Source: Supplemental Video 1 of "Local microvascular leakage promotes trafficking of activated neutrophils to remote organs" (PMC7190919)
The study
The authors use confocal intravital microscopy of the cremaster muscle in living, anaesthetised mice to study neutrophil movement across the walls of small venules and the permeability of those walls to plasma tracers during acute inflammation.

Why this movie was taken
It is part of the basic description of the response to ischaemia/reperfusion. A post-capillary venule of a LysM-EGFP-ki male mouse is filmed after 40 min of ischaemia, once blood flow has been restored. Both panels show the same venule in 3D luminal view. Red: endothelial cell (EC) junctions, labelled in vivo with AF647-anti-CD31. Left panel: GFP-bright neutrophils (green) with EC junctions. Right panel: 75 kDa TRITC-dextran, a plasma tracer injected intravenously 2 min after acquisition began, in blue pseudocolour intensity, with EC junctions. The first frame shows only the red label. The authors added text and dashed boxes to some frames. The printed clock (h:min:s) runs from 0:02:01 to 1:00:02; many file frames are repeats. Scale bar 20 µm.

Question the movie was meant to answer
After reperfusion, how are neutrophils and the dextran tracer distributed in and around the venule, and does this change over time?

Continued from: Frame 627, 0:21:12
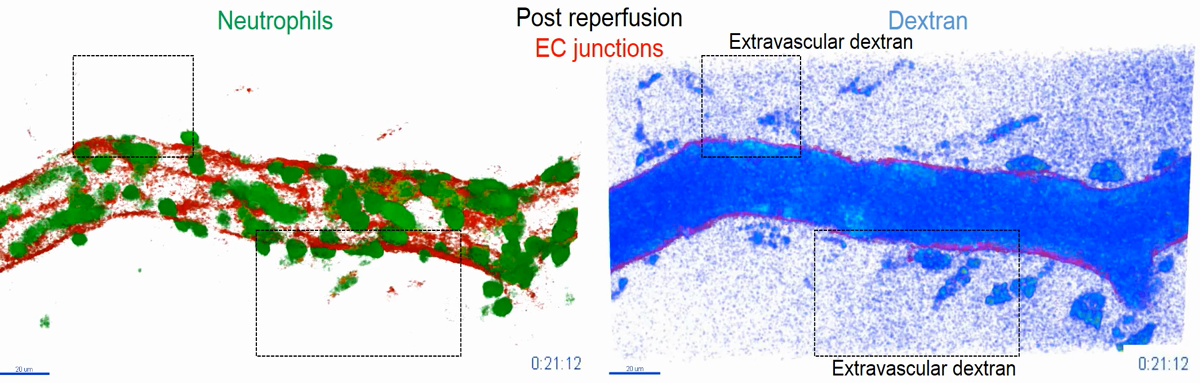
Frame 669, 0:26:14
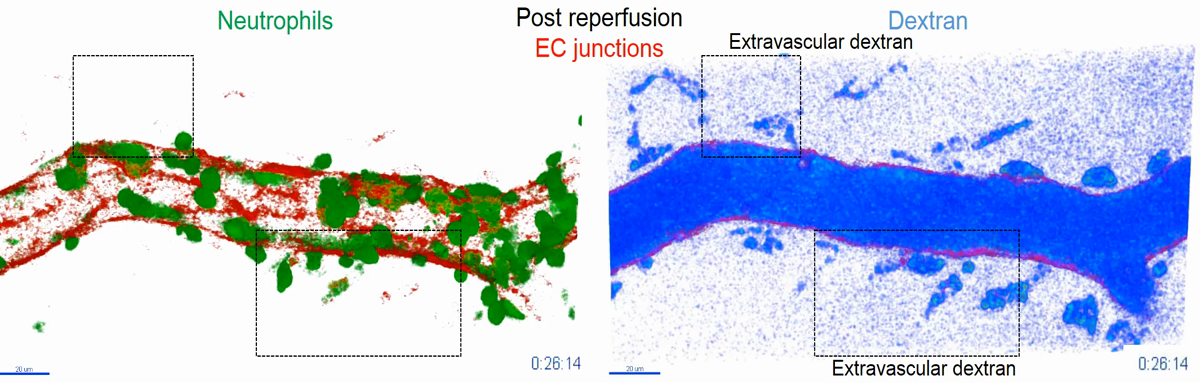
The venule now has neutrophils moving from the wall into the tissue, without a visible return of leakage. In the lower box, an elongated neutrophil emerges beside the wall at 0:25:02 and by 0:26:14 lies roughly 10 µm beyond the endothelial border, the best candidate so far for a cell free of the wall. Another begins projecting from the opposite wall midway along. The rounded cell outside the bend barely moves in five minutes, as if held beneath pericytes or basement membrane, which probably makes that layer a slower step than the endothelium.

No dextran haze forms around these cells, and the diffuse tissue signal keeps thinning while the putative macrophages stay loaded. This fits junctions sealing around or behind migrating cells. Because the bright extraluminal neutrophils have no matching dextran signal, my earlier worry about GFP spill-over looks overstated.

Luminal traffic still fluctuates: long axial streaks at 0:24:34 are gone by 0:25:17, leaving a sparser lumen, while the crowded end stays packed.

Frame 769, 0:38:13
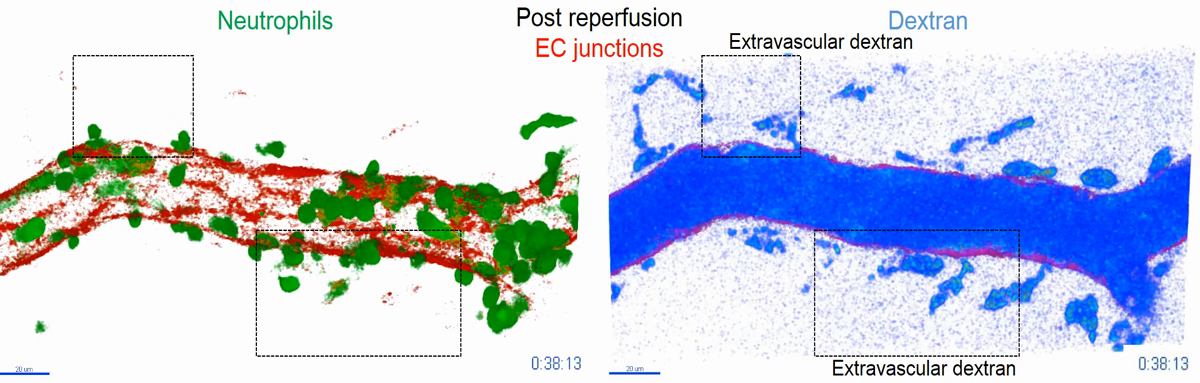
The venule has now let a second neutrophil out, again without visible leakage, and this one travels along the vessel. The cell projecting from the wall midway along, opposite the lower box, flattens and stretches along the outer side from about 0:30 to 0:32. From 0:33:11 it moves steadily toward the bend, about 19 µm in five minutes, first against the wall and from 0:36:04 about 5 µm clear of it. Neutrophils in inflamed cremaster venules are known to crawl on pericyte processes for some 20 minutes before leaving the wall [PMC9672103]; this path would fit, though pericytes are unlabelled here.

Other outside cells behave differently. The rounded cell at the bend flattens against the wall from about 0:31 to 0:34 and rounds up again without leaving. The neutrophil that left earlier in the lower box stays separate but moves only a few micrometres, rounding up. Compact cells along that wall also linger. A large elongated neutrophil enters the imaged tissue from beyond the crowded end, so it need not have left this segment.

No new dextran haze accompanies these movements. The sparse tissue signal thins a little further while the putative macrophages stay loaded, strengthening the separation in time between early leakage and later neutrophil exit here.

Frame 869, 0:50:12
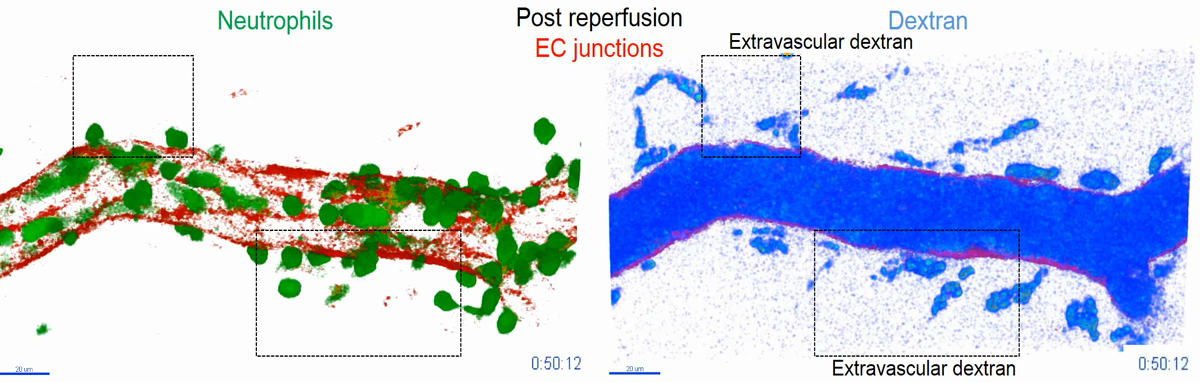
The venule's outside now shows one neutrophil on a sustained run and others holding still. The cell that left the wall midway along continues toward the bend until about 0:44, making roughly 40 µm in 11 minutes, nearly parallel to the vessel, which is directed movement along the wall. It then turns outward, reaching about 15 µm from the lumen at 0:45–0:46, and is back against the border by 0:47:06. There it shrinks, and by 0:50:12 only a faint body remains. A second small body had sat at that same spot from 0:39 to 0:45, so the remnant may be that body, while the traveller re-entered the venule or left the imaged depth.

On the inner side of the bend, a neutrophil at the wall pushes a small part past the CD31 line from about 0:44 to 0:49, then withdraws it, an incomplete crossing.

The lower-box neutrophil barely moves, and the one beyond the crowded end rounds up and stalls. Outside that end, two neutrophils stay linked by a thin strand from 0:45, while the packed group loosens. Luminal streaks surge at 0:45–0:48 and are gone by 0:50:12.

Dextran shows no new haze; tissue speckle thins and the putative macrophages stay loaded, so the barrier still appears largely restored.

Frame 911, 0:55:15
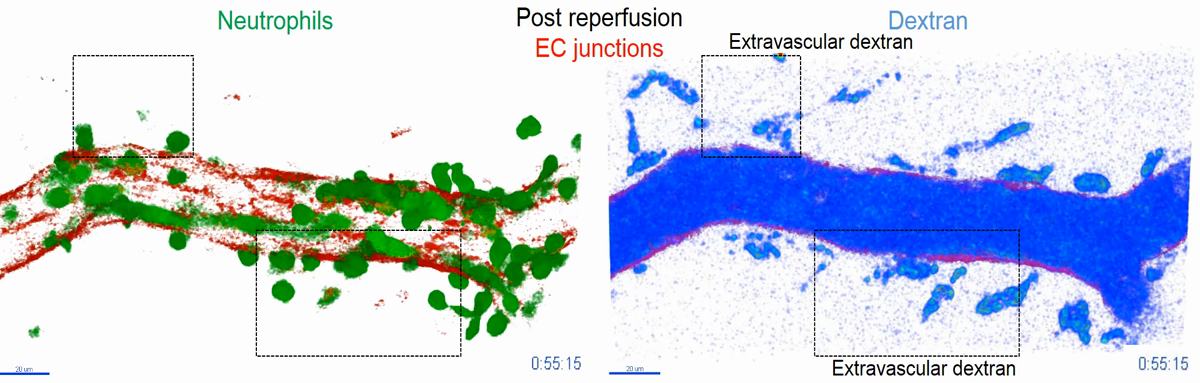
The venule's interior and exterior now run on different timescales: neutrophils inside change within a minute, while many outside hold their place. Luminal traffic thins by 0:52:36, then a band about 50 µm long lies near one wall at 0:54:31 and a longer one near the opposite wall at 0:55:15. Such rapid switching probably reflects trains of rolling or loosely held cells smeared during the scan, not stable adhesion.

Outside, the rounded cell at the bend and the lower-box neutrophil barely move. The neutrophil below the bend changes from flattened to compact while staying against the wall, as a cell probing beneath pericytes might. The small body midway along comes and goes at the border, clearer at 0:53–0:54 and almost gone at 0:55:15, so it remains there but its identity is uncertain. Around the crowded end, neutrophils are more motile: two push out side by side through the outer-bend wall from 0:53:05 and stand away from it by 0:55:15, others stretch into club shapes, and one already in tissue drifts a few micrometres.

Dextran shows no new haze and the putative macrophages stay loaded, so this activity still causes no visible leakage.

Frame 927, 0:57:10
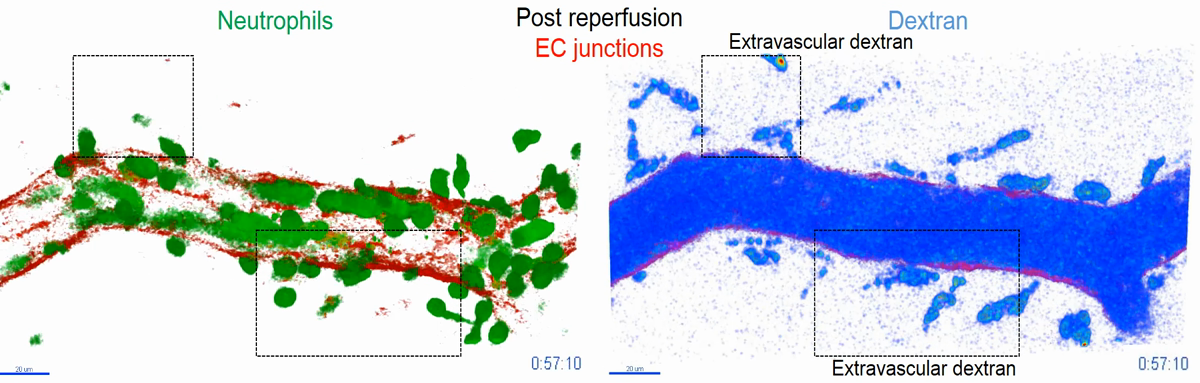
The venule's clearest movement is at the crowded end, where one of the two neutrophils projecting from the outer-bend wall pulls almost free. By 0:57:10 it is drawn out to about 17 µm, pointing into the tissue, with a narrow tail about 2 µm from the CD31-labelled border. A lagging, tapering tail is typical of a neutrophil hauling its rear out of a tight passage, here probably the pericyte or basement membrane layer. Its partner stays attached.

At the bend, the long-stalled rounded cell outside the wall in the upper box also polarises: compact at 0:56:12, it is elongated at 0:57:10, one end against the border and the other toward the tissue. It has flattened and rounded up before, so this need not be the start of an exit. Its neighbours on either side of the bend keep their places, so the trigger may be local or intrinsic to that cell.

Inside, the long bands break into separate cells and short streaks by 0:56:12, then broad bands return within a minute, supporting passing traffic over arrest.

No dextran haze forms around either cell. The whole field shifts by about 3 µm at 0:57:10, so the bright tracer-loaded body at the upper box's far edge more probably drifted into view than newly leaked.

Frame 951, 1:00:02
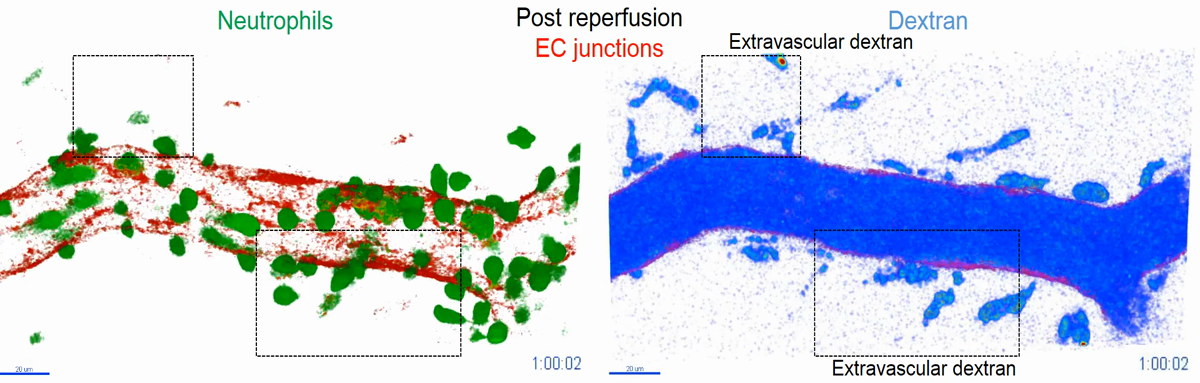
The venule ends the hour with neutrophils still probing beyond its endothelium, and the polarisation seen at the bend was short-lived. Both neutrophils outside the wall in the upper box shorten between 0:58:07 and 0:59:05: one becomes compact, the other broad and lobed, and neither leaves the border. Probably their protrusions found no way through the pericyte or basement membrane layer and retracted. At the crowded end, the neutrophil that had pulled away from the outer-bend wall draws in its tail and rounds up just outside. On the inner side of the bend, a small body pushes beyond the CD31 line again at 0:59:05, where one withdrew earlier, a renewed attempt and not yet a crossing. Outside the crowded end, a stretched neutrophil shortens and a smaller body parts from it, either a shed piece or a second cell.

Inside, the broad bands clear from the bend by 0:59:05, leaving separate cells and shorter streaks, as expected of passing traffic.

No dextran haze returns, although tracer still fills the lumen, so exhausted supply is unlikely to explain the lost leaks; luminal signal has fallen somewhat, so a weak leak would be harder to see. In this venule, visible leakage was early and faded, while extravascular neutrophils accumulated later without it.

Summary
The venule's endothelium holds plasma in while capturing neutrophils from the blood; after reperfusion both functions change, on different timescales. At 0:02:01 several dozen neutrophils already lie in the lumen or against the wall, densest at the widened, branching end. Some stay put for minutes, probably integrin-bound; streaks that come and go between scans suggest passing traffic. Dextran fills the lumen and mostly stays there. Tissue signal beside the crowded end climbs from 0:03:03 to about five times its starting level by 0:07:04 and declines only after about 0:18. A focal haze outside the bend appears at 0:05:05, grows by 0:06:02 and is much weaker by 0:07:04; another, at the opposite wall near the crowded end, peaks at 0:09:02. Junctions probably opened and resealed. Escaped tracer then remains in fixed, cell-sized bodies, probably perivascular macrophages. Neutrophils gather at the outer wall; one lies about 10 µm beyond it by 0:26:14, and another travels about 40 µm along the outside by 0:44. Many linger, round up or retract. At 1:00:02 far more neutrophils lie outside than at the start, without new haze.

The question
Partly, though clearly for distribution and timing. Neutrophils begin almost entirely in the lumen or at its wall (0:02:47). GFP area outside the wall rises gradually, roughly threefold by 0:21 and about tenfold by the end, fastest between 0:21 and 0:36, while many cells remain inside. Dextran stays mainly luminal throughout; extravascular signal builds between 0:03 and 0:09, diffusely at the crowded end and focally at two sites, then declines, leaving loaded cell-like bodies (0:26:14 onward). Visible leakage therefore precedes most neutrophil exit. The movie cannot show whether wall-associated neutrophils caused the early leaks, or exclude slow leakage below detection or balanced by clearance; luminal signal also falls, abruptly at 0:11:08, so part of the later decline is not clearance. It is one venule without a sham control, crossings were inferred from position, and some outside cells may come from elsewhere.

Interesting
1. Tracer-loaded bodies outside the wall persist after the haze fades. They did not fill with the lumen, so they are not perfused capillaries; macrophages may clear leaked plasma. Fairly sure they are cells, less sure of type. Test: label CD206 or LYVE1, deplete macrophages, and measure residual dextran.

2. Extravascular neutrophils linger beside the wall; one at the bend flattens at about 0:31–0:34, polarises at 0:57:10 and shortens by 0:59:05 without leaving. Pericytes or basement membrane may be a slow second barrier, as reported for cremaster venules [PMC9672103], or guidance cues may be weak. The lingering is clear; the cause is a guess. Test: image αSMA-reporter pericytes and labelled basement membrane, and track neutrophils through low-matrix regions.

3. The cell that left the wall midway along travels about 40 µm toward the bend between 0:33 and 0:44, ranges outward, returns to the border by 0:47:06, and by 0:50:12 only a faint body remains, perhaps a different one. It could have re-entered the lumen, as reported for reverse transendothelial migration after ischaemia/reperfusion [PMC4504024], or left the imaged depth. The run is measured; its end is low confidence. Test: photoconvert extravascular neutrophils, image faster and deeper, and look for converted cells in blood.

